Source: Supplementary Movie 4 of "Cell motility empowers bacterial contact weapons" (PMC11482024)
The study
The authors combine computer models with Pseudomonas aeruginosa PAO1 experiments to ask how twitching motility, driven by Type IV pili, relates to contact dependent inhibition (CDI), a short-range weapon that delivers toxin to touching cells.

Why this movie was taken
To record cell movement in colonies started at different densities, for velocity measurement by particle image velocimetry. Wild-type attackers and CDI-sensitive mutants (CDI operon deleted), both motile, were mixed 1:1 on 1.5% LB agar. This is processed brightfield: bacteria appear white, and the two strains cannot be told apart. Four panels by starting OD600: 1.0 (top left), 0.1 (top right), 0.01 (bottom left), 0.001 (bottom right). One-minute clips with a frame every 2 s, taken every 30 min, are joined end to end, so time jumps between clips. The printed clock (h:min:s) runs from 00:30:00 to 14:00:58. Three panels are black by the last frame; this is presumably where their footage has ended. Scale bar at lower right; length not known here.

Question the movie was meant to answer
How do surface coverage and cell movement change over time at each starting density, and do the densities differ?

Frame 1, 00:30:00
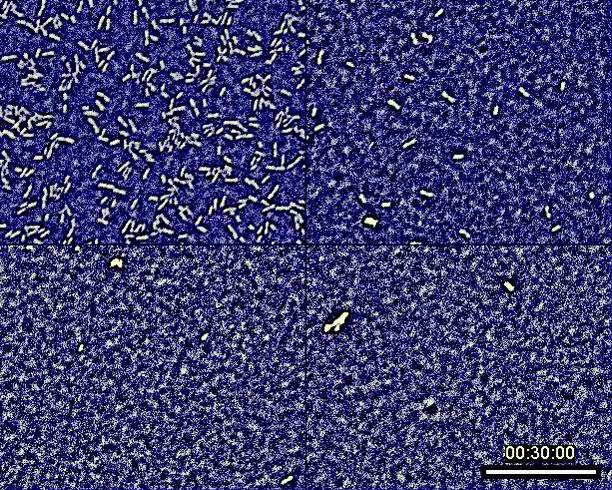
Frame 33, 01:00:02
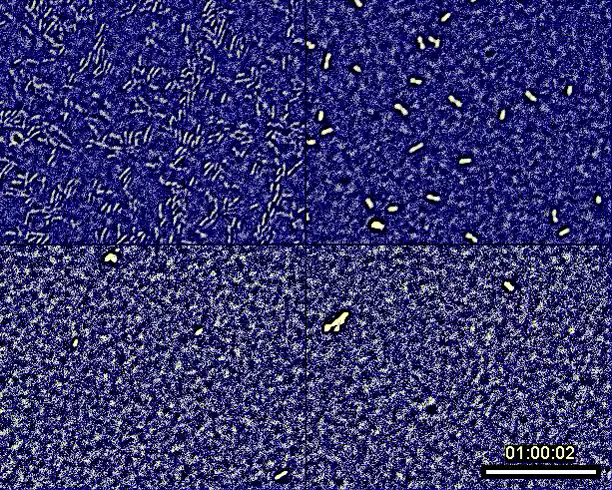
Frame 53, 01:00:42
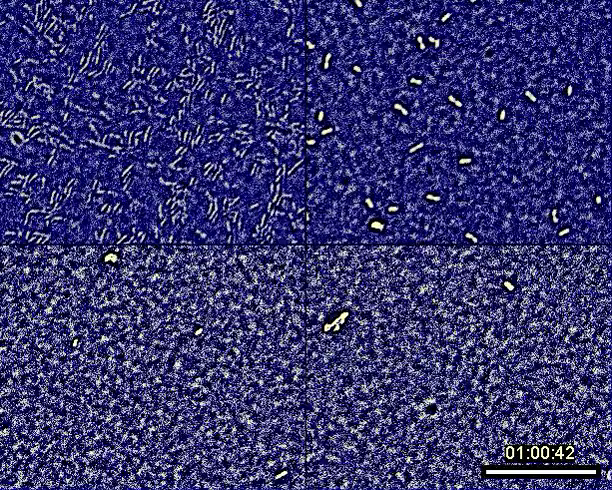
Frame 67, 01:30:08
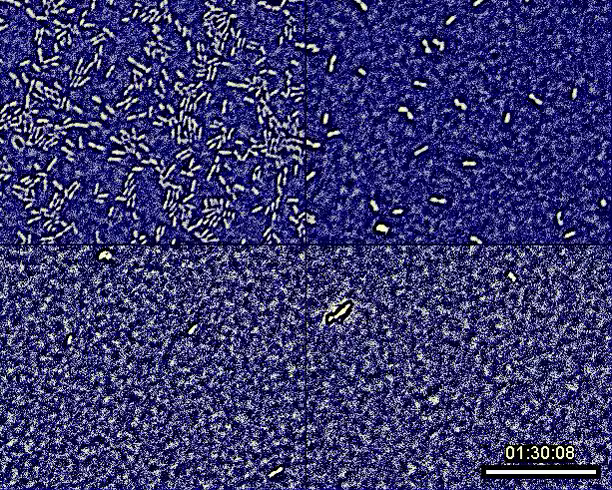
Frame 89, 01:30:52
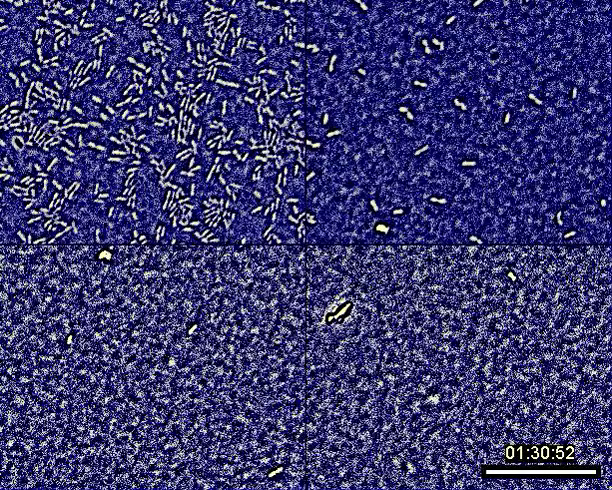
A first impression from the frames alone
Small clusters move at OD 1.0, but rafts of similar size stay still for hours at OD 0.1. Seen: at OD 1.0, rods in small clusters and short chains slide and turn in the first minute, before any visible growth. At OD 0.1, rafts of about four to eight rods around 05:00 hardly move within clips, and sliding starts only in much larger rafts at about 06:00-06:30. Local group size alone therefore does not set the onset of twitching. Inference: a property of the wider neighbourhood may matter, such as the depth of the shared water film, secreted wetting agents, or solutes left by a dense inoculum that draw water from the agar. Alternatively, touching sisters from division may adhere more strongly than cells that settled side by side. This would refine the simple idea of a local crowding threshold and would matter for when CDI attackers can change targets.

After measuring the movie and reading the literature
Same-sized bacterial clumps: crowded ones crawl first
In one densely seeded colony, small clumps of Pseudomonas already contained crawling cells at half an hour (15 of 20 clumps), while clumps of similar size in a tenfold thinner colony were mostly still at four to five hours (4 of 26 moving), so clump size alone does not set when crawling starts; the cause is untested.

Pseudomonas cells crawl over agar with pili, but most rods in this movie stay still until the surface fills. The first reader saw that the number of cells sitting together does not by itself decide when crawling starts. That part holds. The proposed cause, a wider neighbourhood, is not established, and one direct test went against its local form.

In the densest colony, half an hour after spotting, some rods slide or turn by up to about a cell length in a minute. Of clusters of 240-1000 px2, 15 of 20 changed measurably, against 4 of 26 in the tenfold thinner colony at 4-5 h, 3 of 21 and 2 of 13 in the two thinnest. Interleaved frames give almost no change and drift is small. A few rafts of some tens of cells in the thin colonies were still at 7 h by vacated area. Against this, only 20 of 145 dense-colony rods moved at 0.5 h, rod tracking gave a weaker contrast (68/396 vs 7/78), and large OD 0.1 rafts already jostled at 5.5 h.

Across 225 clusters, 76 moving, size predicts movement weakly (AUC 0.64). Surrounding coverage within 60 px ranks clusters better between clips (0.71 with clips left out), but once the cluster's own area is excluded it does not separate moving from still clusters within a clip (0.47). Within clips, size (0.62) and looseness (0.66) do. So the difference lies between whole colonies or times, and within each the cluster's own form matters. In the critical hours, only two OD 0.1 clusters had coverage matching OD 1.0, so a matched test is not possible here.

Geometry is a close rival: clonal rafts are compact, deposited clusters loose. At one range of compactness the contrast remains (11/24 vs 2/15), at the next it does not (1/7 vs 0/14). Drying flow is unlikely, since headings are random and mostly along the cell axis. Liquid, surfactant, slime and pilus dependence are all untested; there is no mutant or wetness control.

The paper links motility to coverage for whole fields and maps velocity at confluency; its replicate medians show no early excess at OD 1.0, though a median would hide a moving minority. The nearest paper opened attributes immobility of isolated Bacillus swarmers to liquid depletion. What is left as new is an equal-size comparison in P. aeruginosa, from one colony per density.

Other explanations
1. Geometry: compact sister rafts are jammed or adhere; loose deposited clusters do not. For: OD 1.0 clusters are looser (median solidity 0.49 vs 0.68) and looser ones move more (rho -0.44 in OD 1.0; within-clip); at solidity 0.7-0.85 OD 1.0 is 1/7 and OD 0.1 0/14. Against: at solidity 0.5-0.7 OD 1.0 11/24 vs OD 0.1 2/15; aligned and misaligned OD 1.0 rods move alike (26/133, 42/263). Likelihood as main cause 0.4; not separable here.
2. Cell history: freshly spotted cells still have active pili. Against: OD 0.1 objects of one or two cells at 0.5-3 h do not move (0/110, 0/52), but few touched another cell, so freshness plus contact is not excluded. 0.15.
3. Drying flow or drift: headings random, mostly along the long axis (polarity 0.15, |cos| 0.87, n=20, 0.5 h), small drift, still neighbours. No pilus-less movie, so pili are inferred. 0.05.
4. Image artefact (focus, per-panel contrast, segmentation): null near zero, motion visible in overlays. 0.03.
5. Growth pushing: unlikely (inference) to give cell-length slides in a minute. 0.05.

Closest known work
Nearest: PMC11623706 (opened): isolated Bacillus subtilis swarmers are immobile from local liquid depletion while clusters move. Same: surface movement needs neighbours. Differs: flagella, 0.5% agar, no equal-sized clusters across inocula. Left as new: the equal-size comparison for P. aeruginosa on 1.5% agar, in one colony per density.
PMC11423576 (opened, passages): bile salts and surface hydrophilicity promote twitching. Same: wetting matters to pili-driven spread. Differs: bulk assay, no cell density.
PMC8609350 (opened, passages): review, shared slime aids group movement of pili-driven cyanobacteria. Differs: phototaxis, other organism.
PMC10259483 (opened, passages): PAO1 twitching and microcolonies depend on substrate stiffness in flow cells; no inoculum threshold in passages read.
PMC5856753 (listing only): polar adhesion shapes microcolonies; bears on the sister-adhesion rival.
PMC11482024 (source, opened).

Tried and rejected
Withdrawn: the first draft's claim that 60-px coverage explains the contrast (AUC 0.80). It included the cluster's own area and mixed clips; with own area removed and clips compared internally it is at chance. Surrounding coverage within 30 px fails too (0.47 with clips left out). Also against: OD 0.1 at coverage 0.22-0.30 only 1/6 moving; a small OD 0.1 raft beside moving cells at 6.5-7 h looked still (by eye).
Fixed-threshold segmentation failed because contrast is rescaled per clip. Frame differences were dominated by grain. Rod tracking in tight rafts is less reliable. Dim late clips (OD 0.1 at 7.0 h) were left out of the regressions because coverage is underestimated.

